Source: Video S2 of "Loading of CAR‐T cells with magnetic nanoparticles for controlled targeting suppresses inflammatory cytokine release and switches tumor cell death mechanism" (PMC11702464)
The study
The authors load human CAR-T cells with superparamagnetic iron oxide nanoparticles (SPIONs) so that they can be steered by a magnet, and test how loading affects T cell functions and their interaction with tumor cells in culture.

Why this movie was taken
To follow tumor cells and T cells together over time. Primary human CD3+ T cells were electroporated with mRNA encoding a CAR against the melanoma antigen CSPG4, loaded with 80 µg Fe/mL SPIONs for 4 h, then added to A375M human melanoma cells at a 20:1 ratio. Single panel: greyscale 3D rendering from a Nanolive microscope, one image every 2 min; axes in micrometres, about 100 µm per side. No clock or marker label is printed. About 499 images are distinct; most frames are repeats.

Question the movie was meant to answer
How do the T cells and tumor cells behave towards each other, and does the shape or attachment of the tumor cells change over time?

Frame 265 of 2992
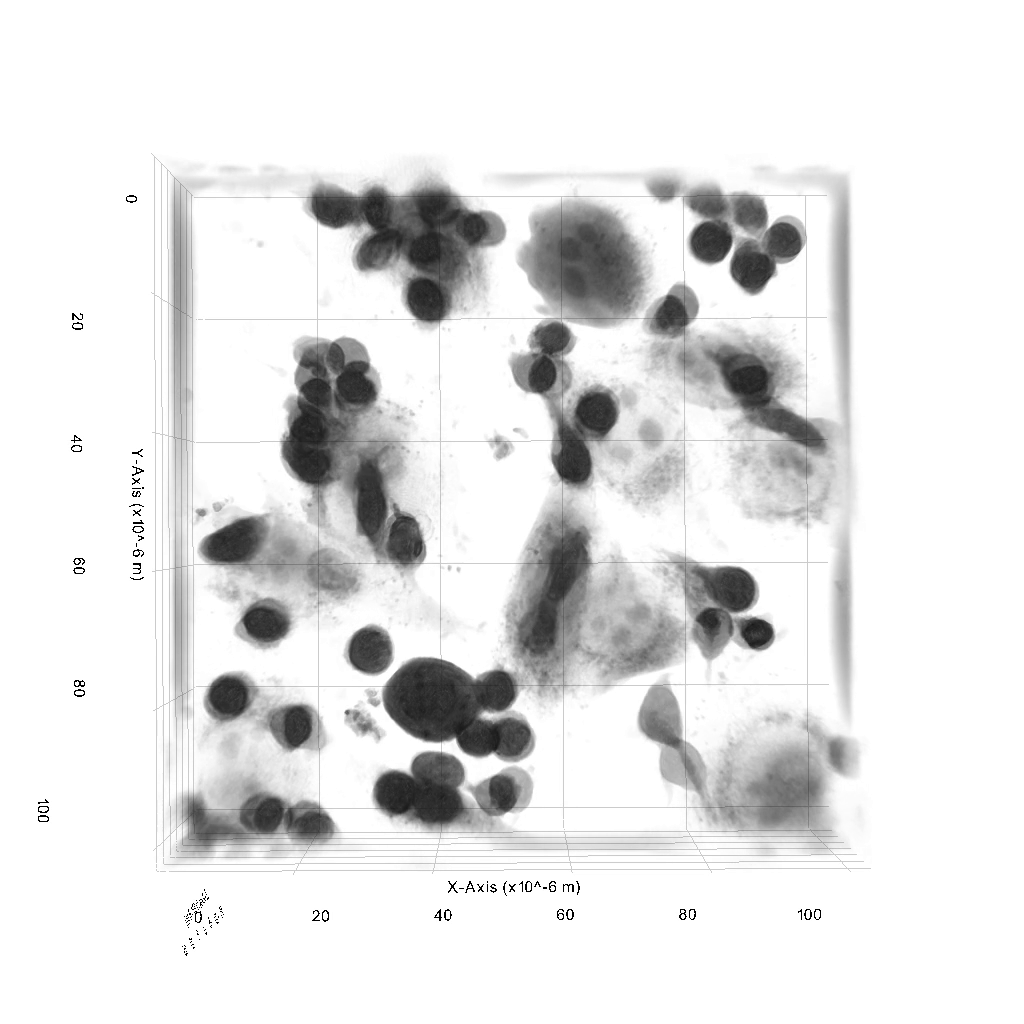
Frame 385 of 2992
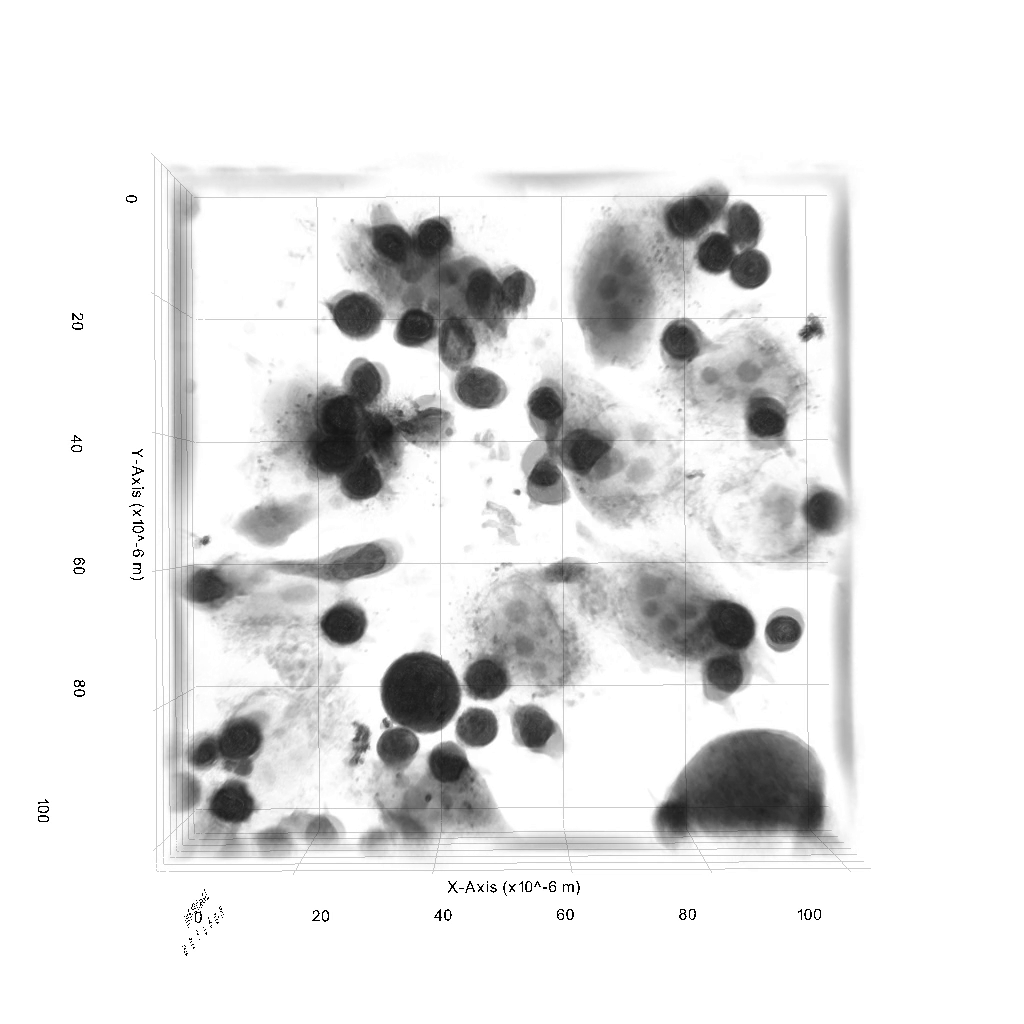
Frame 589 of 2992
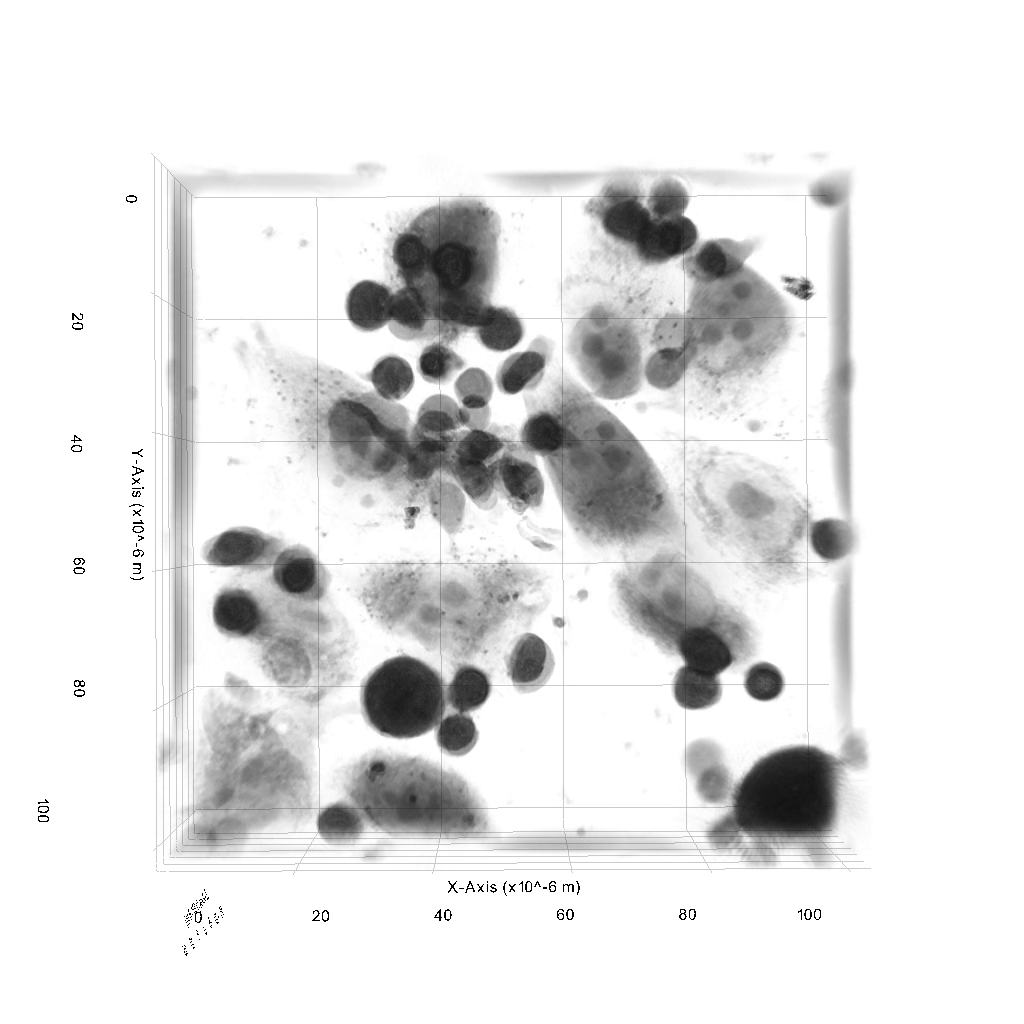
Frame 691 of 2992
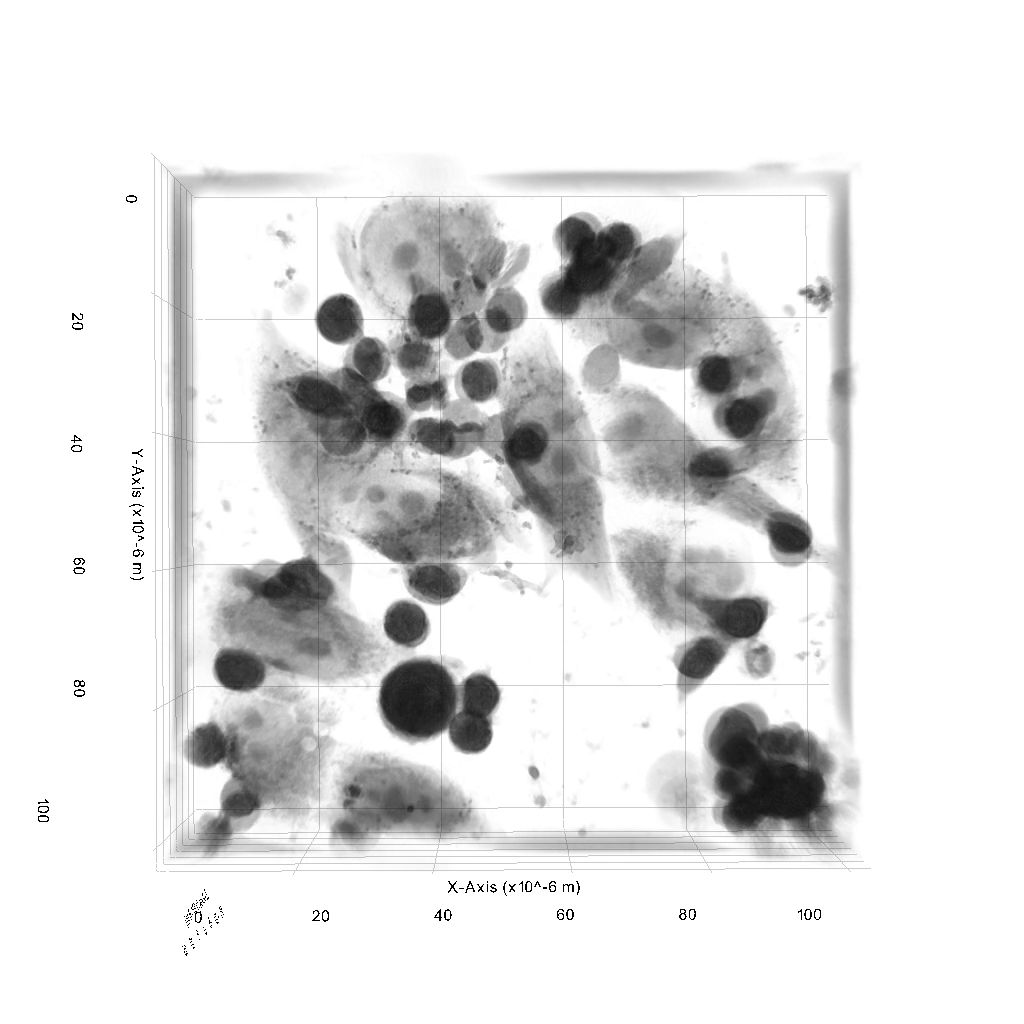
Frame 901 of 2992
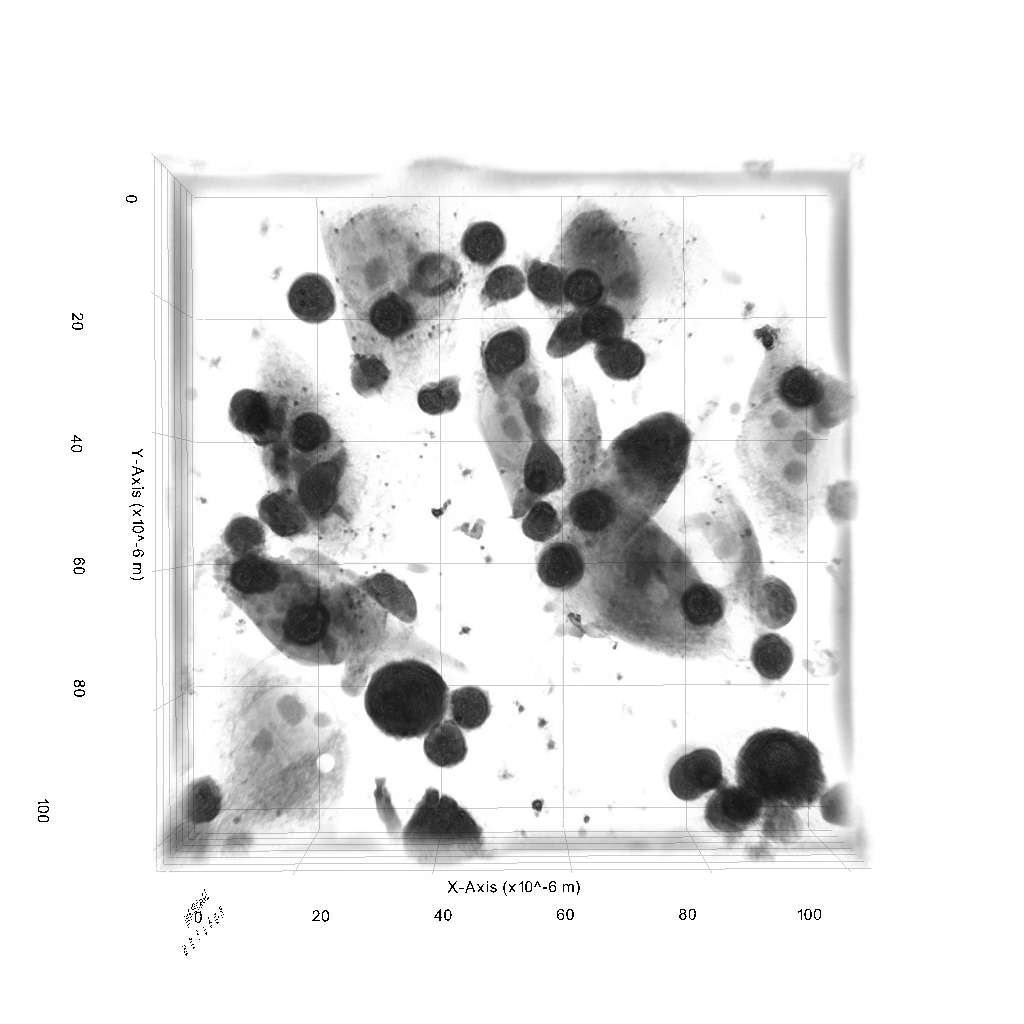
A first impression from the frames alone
A melanoma cell appears to survive about 9.5 h as a compact sphere, re-spread under continued T cell exposure and then last to the end. Frames: a spindle cell carrying T cells in frame 1 is a compact dense sphere by frames 163-265. It stays one until about frame 1964, becomes spiky at 2017 and is a flatter cell with a nucleus and nucleoli by 2135-2143. It contracts again by 2437 but is still dense, tapered and nucleolated at 2989, while neighbours have become ghosts. Established: rounding is usually read as an early sign of a lethal hit, and attachment-based killing assays count lost attachment as loss of viable cells. Inference: the cell enters a long, reversible, low-adhesion state, either after a sublethal hit it repairs or as a protective contraction that reduces the T cell contact area. If common, such a state would inflate early killing scores and seed survivors. Main doubt: the cell sits in a crowded group from about frame 1281, so an identity swap is possible.

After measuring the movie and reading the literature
A rounded melanoma cell flattens again and survives
In one film of melanoma cells with tumour-killing CAR-T cells, 1 of about 10 long-compact melanoma cells whose later course could be followed flattened again, after at least about 10 hours as a ball or egg shape, and still looked intact at the end; why is untested.

What could not be tested comes first. There is no raw stack, no marker of damage or death and no second CAR movie, and the picture of Figure S7 was not opened before the call budget ended. The key identity step was judged by eye, and the late activity test failed to discriminate.

What is seen is one cell. A melanoma cell carrying three T cells contracts over about the first hour. One compact body is then tracked from frame 171 to 2041, its centre within about 6 um of the start. It is nearly round until about frame 600 and egg-shaped later. It stayed anchored, so 'low-adhesion' is not supported.

At 1901-2041 a dying, vacuolated neighbour slides against it. Two bodies are resolved before and between two merged intervals, and two come out: a flat cell at the focal position and a crusted sphere below. I put identity at about 85%. The spikes are hairs around debris, not the cell's own shape. Afterwards one nucleus with two nucleoli is recognisable to 2956, while the cell partly contracts and then elongates.

The count is 1 long re-spreading in about 10 long-compact bodies with a followable course. About nine others became ghosts, became crusted or stayed compact; at least two more were unresolved. Two points cut against a special state. A corner cell looked paler for a while before becoming a ghost, so paling alone does not prove recovery. A dark clump early in the supplied overview was followed by a flat cell, so short reversals may be ordinary.

The presumed Mock movie gave 0 of 1 repeats. Rounding followed there was division, with a plate, in about 160-200 frames. It also contains small dark bodies that stay compact to the end, which weakens any claim that compactness is specific to CAR-T attack. Mitosis is disfavoured for the focal cell but not excluded.

Cause, sublethal injury and protection are untested. Duration is about 10 h on the supplied clock and could be up to 18 h.

The source paper, in the passages and Figure 5 examined, reports apoptosis and detachment only. The nearest opened paper shows recovery of melanoma cells from sublethal CTL hits. What is left as new is one human A375M cell with a long compact phase and re-spreading among CAR-T cells. It is a caution against treating rounding as certain death (compare), not evidence of how often this happens.

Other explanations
These are separate doubts, not shares of 100%.
Identity swap, about 15%: FOR, the bodies merge at 1976 and about 2016-2041 and the automatic track ends there. AGAINST, two bodies in, two out, positions kept, and the neighbour already had holes at 1946.
Mitotic arrest or slippage, about 8%: FOR, round and dense. AGAINST, no plate in sampled high-gain views, smaller than the dividing Mock cells, one nucleus afterwards; no DNA marker, so not excluded.
Leaky or dying cell that only looks flat, about 10%: FOR, paler, nucleoli visible, and the corner cell paled before becoming a ghost. AGAINST, it darkens, reshapes and elongates over about 900 frames. The activity test does not decide.
Cell-in-cell, about 5%: FOR, published in melanoma with T cells. AGAINST, no engulfment in the sampled start, small body, one cell afterwards.
Contraction not caused by T cells, about 45%: stress, crowding or unforced shape change; no matched control.
Imaging artefact: steady T cell grey argues against a display change; the radial hairs overlie the event and hide about 35 file frames.

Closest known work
All opened by keyword only.
Nearest: PMC8410835: B16F10 cells survive sublethal CTL hits; lamina ruptures recover in a median 49 min and damage half-life is about 57 min. Same: survival after T cell contact. Differs: reporters prove hits there; here none. LEFT AS NEW: one human A375M cell with CAR-T cells, compact for at least about 10 h, then re-spread.
PMC13670589: B16 rounding taken as morphological commitment, mean 164 min to GFP loss. Same readout; different cells and T cells, so the times are not directly comparable. Several other cells in this film were also compact for hours before breaking down.
PMC9489212: transient cell-in-cell melanoma structures that disperse once T cells are removed. Differs: single cell, T cells present.
PMC11956947: A375 persisters survive CTL attack. Differs: no re-spreading in passages read.
PMC11799124: detached melanoma cells with apoptotic features that may recover. Differs: no T cell attack.
Search results only, not opened: PMC6170572, PMC9166643 (anastasis reviews).

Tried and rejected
Image cadence: no duplicates at a spacing of five, clock not fixed. First fate tracker returned nothing; rerun at half resolution. First high-gain crop missed the cell; redone. Late automatic tracking fails because of T cells; area bin 1260-1560 merged. Late activity test: one ghost patch and the empty patch show it does not discriminate, so it is not used as evidence of life. Mitosis and cell-in-cell disfavoured, not excluded. No paper on reversible rounding with re-attachment under lymphocyte attack surfaced in two searches, which is weak evidence of absence.

